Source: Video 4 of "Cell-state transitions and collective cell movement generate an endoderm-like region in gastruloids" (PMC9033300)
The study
The authors grow gastruloids, 3D aggregates of mouse embryonic stem cells, in low-adherence wells in N2B27 medium with Activin and FGF throughout. A 24 h pulse of Chi (Chiron, a Wnt agonist) is given from 48 h after plating. They follow aggregate shape, cell movements and the markers E-cadherin and T-Brachyury (T-Bra) to study how germ layers, in particular endoderm, form.

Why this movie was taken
It is part of the basic description of the T-Bra reporter over time and covers the Chi pulse itself, before the later shape changes are studied. One live aggregate carrying T-Bra-GFP, a reporter for the transcription factor T-Bra, is filmed by epifluorescence in a single panel. The caption does not say whether all cells carry the reporter or whether reporter cells were mixed with unlabelled ones. The display runs from dark blue to green; no colour key is given, but green appears to be the higher signal. The movie covers 48 h to 72 h after plating; the frame interval is not stated and no clock is printed. Scale bar 100 µm.

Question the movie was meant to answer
Does the T-Bra-GFP signal in the aggregate change during the Chi pulse, and if so, when and where?

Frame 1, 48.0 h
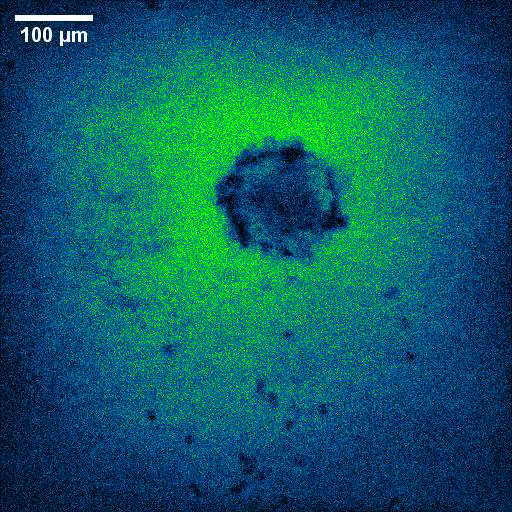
The aggregate is a ball of mouse embryonic stem cells, about 150-160 µm across, that has just reached the start of its Chi pulse and shows no detectable T-Bra expression. Its cells are darker than the surrounding medium, whose weak fluorescence dominates the contrast here, so low or patchy reporter expression could be hidden. No cell or region stands out as T-Bra-positive, and the lighter interior patches do not exceed the medium. The ragged outline probably comes from loose, rounded cells at the surface: bright-field views of companion aggregates at this stage show such cells around a more compact body, though this channel cannot resolve them.

In the embryo, T-Bra is a Wnt/β-catenin target that marks the primitive streak, where epiblast cells become mesoderm and endoderm. By 48 h the cells of such aggregates have typically left naive pluripotency and are primed to respond to Wnt. Some T::GFP gastruloids already express T, even asymmetrically, by 48 h without Chi (PMC5702072, PMC11607688), so the dark start here is informative. Chi inhibits GSK3, which stabilises β-catenin throughout the aggregate, while Activin and FGF supply the other streak-promoting signals. The experiment asks when T-Bra follows, and whether all cells switch it on together or only some, perhaps at one side. Because GFP must be transcribed, translated and matured, the visible signal should lag behind the gene's activation by probably a few hours.

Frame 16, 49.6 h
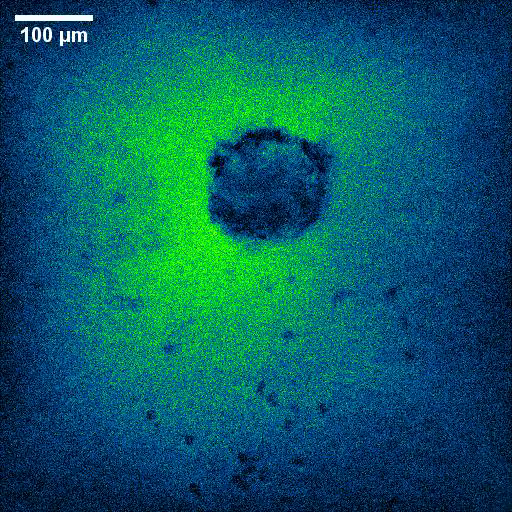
T-Bra-GFP is still undetectable 1.6 h into the Chi pulse: the aggregate remains darker than the medium on all sides, and its slightly lighter interior patches shift from frame to frame without building up. This silence does not mean that the cells are failing to respond. β-catenin can accumulate within an hour or two of GSK3 inhibition, but T-Bra transcription and GFP maturation must follow, and the bright medium could mask the first weak expression.

The aggregate itself turns gradually, carrying a protruding clump of surface cells part-way around its edge, and drifts roughly 20 µm while most of the small dark specks nearby stay put. It is therefore moving freely in its low-adherence well, through fluid flow, rolling or perhaps its own cell movements. A fixed side of the image is thus not a fixed side of the tissue. The outline also becomes somewhat smoother, especially opposite the clump; cells may be tightening their contacts, or protrusions may have rotated out of profile.

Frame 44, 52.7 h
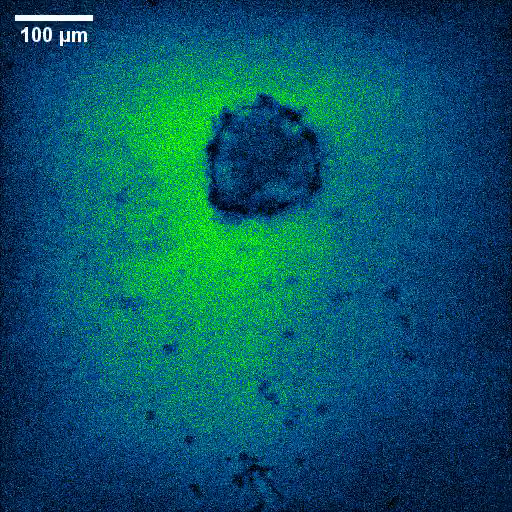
T-Bra-GFP remains undetectable 4.7 h into the Chi pulse: no part of the aggregate exceeds the fluorescent medium. A paler band does appear just inside the dark rim between 50.2 and 50.6 h and persists in changing form. It arises abruptly, as the aggregate shifts position, and does not brighten steadily, so a roll or focus change exposing different tissue is likelier than reporter onset, though weak expression cannot be excluded. T-Bra may still be off, or its transcripts may already be present while GFP accumulates; the movie cannot separate these.

The aggregate drifts about another 30 µm while keeping a diameter near 150 µm; a few hours of proliferation would enlarge it only slightly. Its surface becomes knobbly again, with small, probably cell-sized bumps changing around the edge. This weakens the earlier suggestion of lasting compaction: surface cells are probably still rounding up, protruding or loosely attached, although rotation also brings different bumps into profile.

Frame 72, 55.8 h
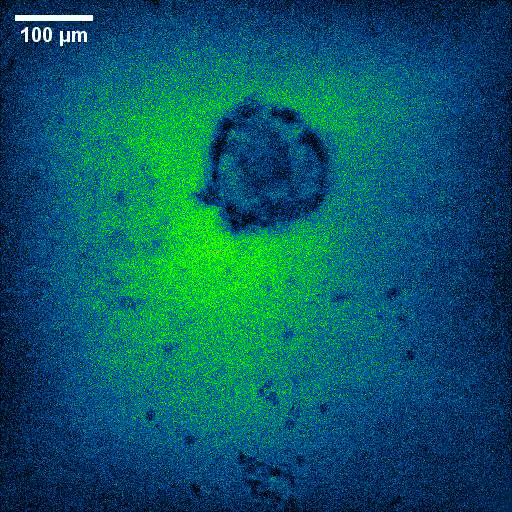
T-Bra-GFP is still not distinguishable 7.8 h into the Chi pulse. Patches just inside the aggregate's edge become paler at 55.2 h, but most fade again by 55.8 h, and none clearly exceeds the medium. GFP usually persists for hours once matured, so such a rapid loss points to rolling or a focus change rather than a brief burst of T-Bra. Low expression could still be hidden, and T-Bra transcription may already have begun below detection.

The aggregate's surface becomes more even from about 54.8 h, especially along one flank, where a smooth, nearly continuous dark rim replaces separate knobs. Outer cells may be tightening their contacts through E-cadherin, which is not visible here, but rotation could also bring a smoother face into profile. At 55.8 h a small clump, probably one or a few cells, juts from the opposite flank; it may be extruding, loosely attached or newly rotated into view. Any compaction is therefore incomplete, and the diameter has grown little, if at all.

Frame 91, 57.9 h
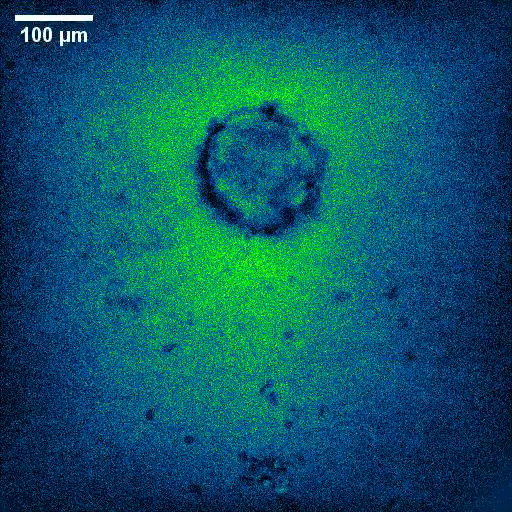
The aggregate's interior begins to brighten over this interval, probably as the first weak T-Bra-GFP spreads broadly through its cells, about 9 h into the Chi pulse. Its signal, flat since the start apart from the brief lightening near 55.2 h, climbs from about 56.7 h and by 57.9 h is about 1.7 times its earlier level, while the medium and the dark rim stay much the same. The core rises together with the outer tissue, so onset looks diffuse, not one-sided, although a paler arc along one flank is visible from about 56.4 h. The tissue remains darker than the medium, and a roll or focus change could add to the effect, as the earlier transient shows; but that lightening was lost within an hour, whereas this one keeps building. It suits a cell-wide response to a shared bath of Chi, delayed by transcription and GFP maturation.

The aggregate also rounds up. The clump jutting from its flank at 55.8 h loses prominence by about 56.2-56.5 h, juts again at nearly the same place around 56.7-57.2 h and is reduced by 57.4 h, so it is probably the same loosely held cells turning in and out of profile. By 57.9 h a nearly continuous dark rim encloses a rounder body. Surface cells may be tightening their contacts and drawing the tissue toward the shape of least surface, as cohesive aggregates do, but a few knobs remain.

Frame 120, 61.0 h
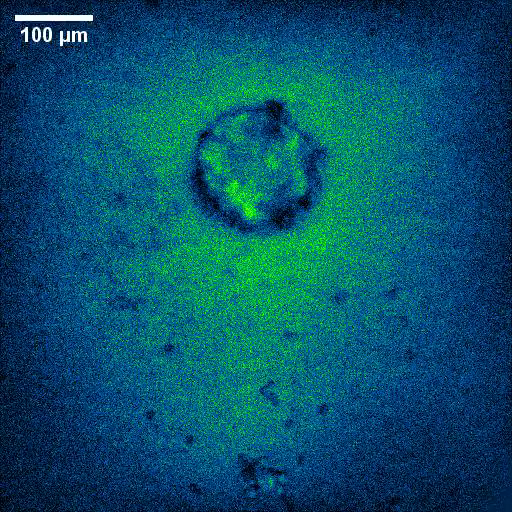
T-Bra expression becomes patchy as well as broad: strongly expressing groups of cells emerge about 11-13 h into the Chi pulse, on top of a rise through the whole interior. The interior brightens from just over half the medium's level at 57.9 h to nearly nine-tenths at 61.0 h. Within it, small patches, probably one or a few cells each, emerge around 59.0 h, and from 59.9 h one group just inside a flank brightens steadily until, by 60.5-61.0 h, it exceeds the nearby medium. The surface clump stays at nearly the same place meanwhile, so rolling in the image plane is not the cause, and a focus change alone would not readily explain so sustained a rise. The medium dims slightly, which helps the contrast but cannot raise the tissue's own signal.

Most of the interior is therefore probably responding weakly while a few groups lead. The clump, the tissue beneath it and a sector of the opposite periphery stay darkest. Although Chi reaches the whole aggregate, cells probably differ in readiness or local signals; unlabelled cells or out-of-focus depth could also contribute. The dark rim may be partly optical, so it does not prove that outer cells lack T-Bra. One-sided polarity is not established.

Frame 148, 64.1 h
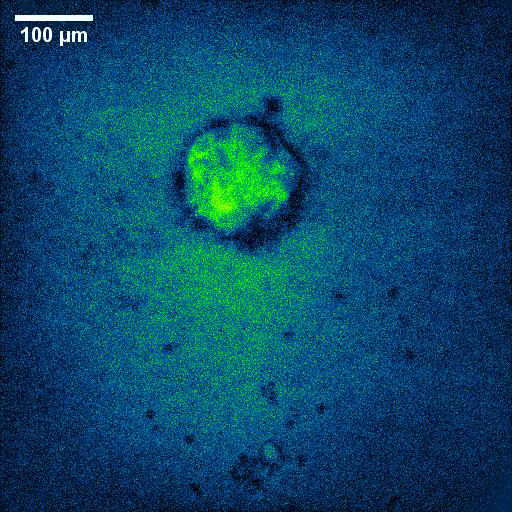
T-Bra expression intensifies across most of the aggregate's interior by 64.1 h, and the tissue overtakes its medium. The interior as a whole passes the medium at about 61.3 h, 13 h into the pulse; by 62.6 h most of it exceeds the medium, and by 64.1 h it is about 1.7 times as bright. The first group brightens through 62.0 h while patches across the core join up. Fading medium improves contrast, but the tissue's own signal also rises by roughly half. Because a weaker rise already ran through the interior, this filling-in fits many cells raising T-Bra together, some ahead of others, better than migration of a few positive cells. Wnt ligands made within the aggregate could help: in other T-Bra::GFP gastruloids, blocking Wnt secretion before the Chi pulse largely abolished expression until 96 h (PMC5702072). Whether early responders recruit neighbours here is a guess.

The early flank holds some of the brightest tissue, so expression is widespread but uneven, without clear polarity. The clump and a peripheral patch on the opposite side stay dark. The clump moves outward on a narrowing neck and looks almost detached by 64.1 h, though still connected; it may be loosely attached, perhaps dying, cells.

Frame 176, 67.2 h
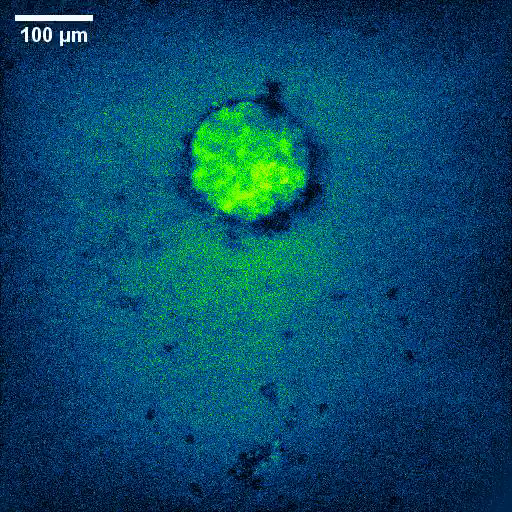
T-Bra expression is consolidating across the aggregate, 16-19 h into the Chi pulse. The strongly positive area widens from about 126 µm at 64.1 h to 141 µm at 65.9 h, mainly because the dark sector at the periphery fills in, and reaches about 145 µm by 67.2 h, with the strongest patches so far. Continued Wnt activation is probably recruiting late cells while stable GFP builds up in early ones. Much of the tissue now lies near the top of the display, so further accumulation is hard to read.

Between 65.9 and 67.2 h the positive area shrinks again to about 133 µm at 66.6 h, with dim sectors beneath the clump and at the recently filled edge, then recovers as the aggregate shifts about 25 µm. Stable GFP is not lost and remade that fast, so this dip is probably a roll or focus change. The brightest patch at 67.2 h, away from the early flank, is for the same reason not evidence of migrating cells or a new pole. Persistent mottling suggests that T-Bra levels still differ between cells, although overlapping depths blur this.

The dark clump remains tethered, turning with the body and lying closer to it by 67.2 h, still without detectable T-Bra.

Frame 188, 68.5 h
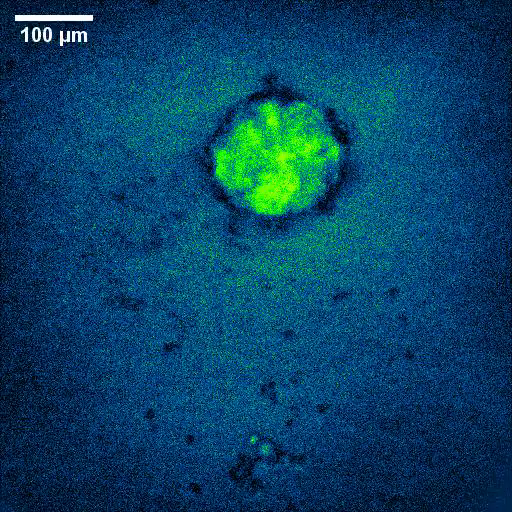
T-Bra expression remains widespread and uneven 19-20.5 h into the Chi pulse, with little further net change. A broad group of strongly expressing cells on one flank looks like a more compact domain from about 67.8 h, and the rest of the tissue shows moderately bright patches with dimmer gaps, but the contrast between that flank and the rest stays about the same. Early or strongly responding cells may still be accumulating GFP, but the interior sits near the top of the display, so such a rise would not show. Changing depth could also bring a bright group into focus.

The aggregate also turns by roughly 30°: the tethered clump and other T-Bra-negative surface clumps move around its edge in the same sense and by the same amount as the mottled pattern inside. The changed position of bright patches therefore reflects mainly whole-tissue rotation, not migration of positive cells, and the surface clumps travel with the body. One bright sector is not yet a stable pole. The diameter barely changes, with no elongation.

Small bright spots in the debris away from the aggregate could be shed reporter cells or autofluorescent dying ones.

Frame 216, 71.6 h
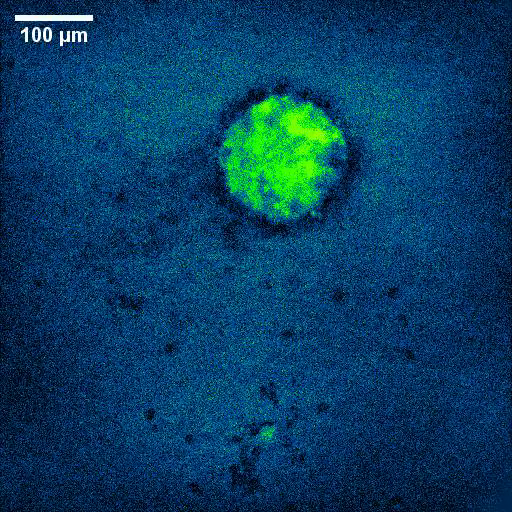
T-Bra expression is now aggregate-wide near the end of the Chi pulse, 23.6 h in, but still uneven and without a stable pole. The strongly expressing domain holds its flank through 70.0 h, then fades into its surroundings by about 70.6 h. A second flank has meanwhile been strengthening: bright spots appear there from about 69.0 h, merge into a band by 70.2-70.6 h and persist to 71.6 h. That gradual gain, over about two hours and without much turning in the image plane, could be real accumulation of T-Bra-GFP. The quick fading of the first domain is too fast for loss of stable GFP or for cells to cross the tissue, so a slow out-of-plane tilt or focus change may explain both. The first domain was therefore probably one of several patches of high expression. Dim gaps, including a notch beside the bright band, suggest some cells remain low or unlabelled.

The T-Bra-positive body becomes only slightly rounder, from about 160 × 143 to 160 × 150 µm, which cohesion, growth or rotation could explain. The tethered clump is no longer prominent after about 69.2 h, perhaps reabsorbed or turned out of profile. Some other gastruloids have a T pole by 72 h (PMC11607688), while others first express T-Bra throughout and restrict it later (PMC4302915); this aggregate resembles the second case, and it has not elongated.

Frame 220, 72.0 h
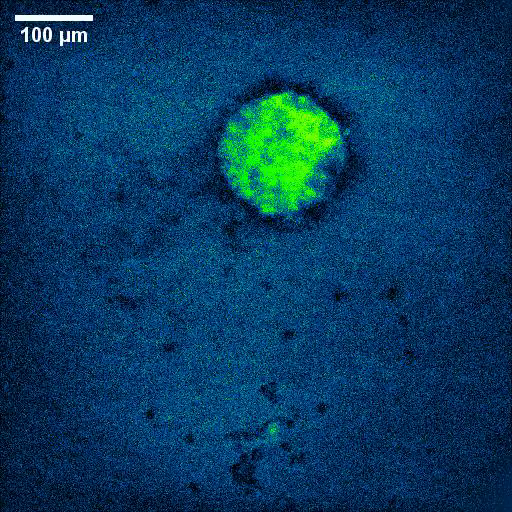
The aggregate ends its Chi pulse with T-Bra expressed throughout most of the tissue but at unequal levels, and these 0.4 h add no clear new change in expression. Between 71.6 and 71.7 h the aggregate turns by roughly 15-20°: the brightest band, a strongly expressing patch at the edge, the dim notch and the dark surface rim move around together, then swing back slightly. The pattern is thus carried by the tissue on this timescale. The notch's persistence suggests a group of T-Bra-low or unlabelled cells, or cells lying out of focus. The band softens by 72.0 h, too quickly for loss of stable GFP, so tilt or focus is likelier.

The body stays nearly round, about 150-160 µm across, without elongation. Over the pulse, T-Bra rose from undetectable: a weak, broad rise through the interior from about 9 h, brighter scattered patches at 11-13 h, and tissue brighter than its medium from about 13 h, filling most of the aggregate by 16 h. Uniform Wnt activation probably made most cells competent to express T-Bra, while cell-to-cell differences set timing and level; no stable pole formed.

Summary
Chi inhibits GSK3 and so should stabilise β-catenin throughout the aggregate, while Activin and FGF supply other primitive-streak signals; T-Bra is a known target of this pathway. From 48 to about 56.5 h the aggregate shows no lasting T-Bra-GFP, only a brief lightening near 55.2 h that probably reflects rolling or focus. It drifts, turns and partly smooths its ragged surface, perhaps through tighter cell contacts. From about 57 h, 9 h into the pulse, signal rises weakly through the whole interior, probably the first T-Bra-GFP. Brighter scattered groups stand out at about 59-61 h, the interior as a whole overtakes the medium at about 61.3 h, and most of it is positive by 62.6-64 h. Many cells probably raise T-Bra nearly together, some ahead of others; migration of a few positive cells would not give this. Expression then fills out and stays uneven to 72 h. Bright sectors shift as the whole tissue turns and probably tilts. The aggregate stays nearly round, without elongation or a stable T-Bra pole. The delay combines gene response, GFP maturation and detection against fluorescent medium, so transcription probably begins earlier than the visible signal.

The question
Yes: T-Bra-GFP rises during the pulse. The aggregate is about a third as bright as its medium at 48.0 and 55.8 h, about half by 57.9 h and nearly equal at 61.0 h, with scattered brighter patches; most of the tissue is positive at 68.5 and 72.0 h. The rise is broad, with no fixed side. Exact onset is less certain: medium fluorescence hides weak early signal and fades later, and display scaling is unknown and near its ceiling after about 66 h, so fold changes cannot be read. Epifluorescence mixes depths, and turning hampers tracking of regions. This movie has one aggregate and no untreated control, but in a companion movie starting at 72 h unpulsed aggregates stay dark while pulsed ones carry T-Bra, which supports Chi as the cause. Most of those pulsed aggregates are still round at 72 h, and clear poles are visible near 104 h.

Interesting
1. T-Bra rises broadly but with leading groups despite a shared bath of Chi. Cells may differ in pluripotency state, cell cycle or local Wnt and Nodal signalling. Other gastruloids also express T-Bra across the whole aggregate before restricting it (PMC4302915), and blocking Wnt secretion before Chi largely prevents expression until 96 h (PMC5702072). Patchiness is fairly certain; its cause is not. Light-sheet tracking of T-Bra with a β-catenin reporter and a constitutive nuclear label, with and without blocked Wnt secretion, would test this.

2. A signal-poor rim and surface clumps surround the positive tissue and turn with it. Bright-field views of companion aggregates during the same pulse show loose, rounded cells around a smoothing compact body, so the clumps are probably such cells, T-Bra-low, unlabelled or dying; part of the rim may be an optical shadow. Confidence is moderate for the clumps and low to moderate for the rim. Confocal sections stained for nuclei, T-Bra, E-cadherin and cleaved caspase-3 would distinguish these.

3. The aggregate grows from roughly 155 to 200 µm including the rim, and its body from about 116 to 153 µm, so its volume roughly doubles in 24 h. That is probably less than unhindered stem-cell division would give; cell loss at the surface, slower cycling or compaction could explain the shortfall. Confidence is low to moderate, since the edges are blurred. Counting nuclei in 3D with EdU and death markers would test this.

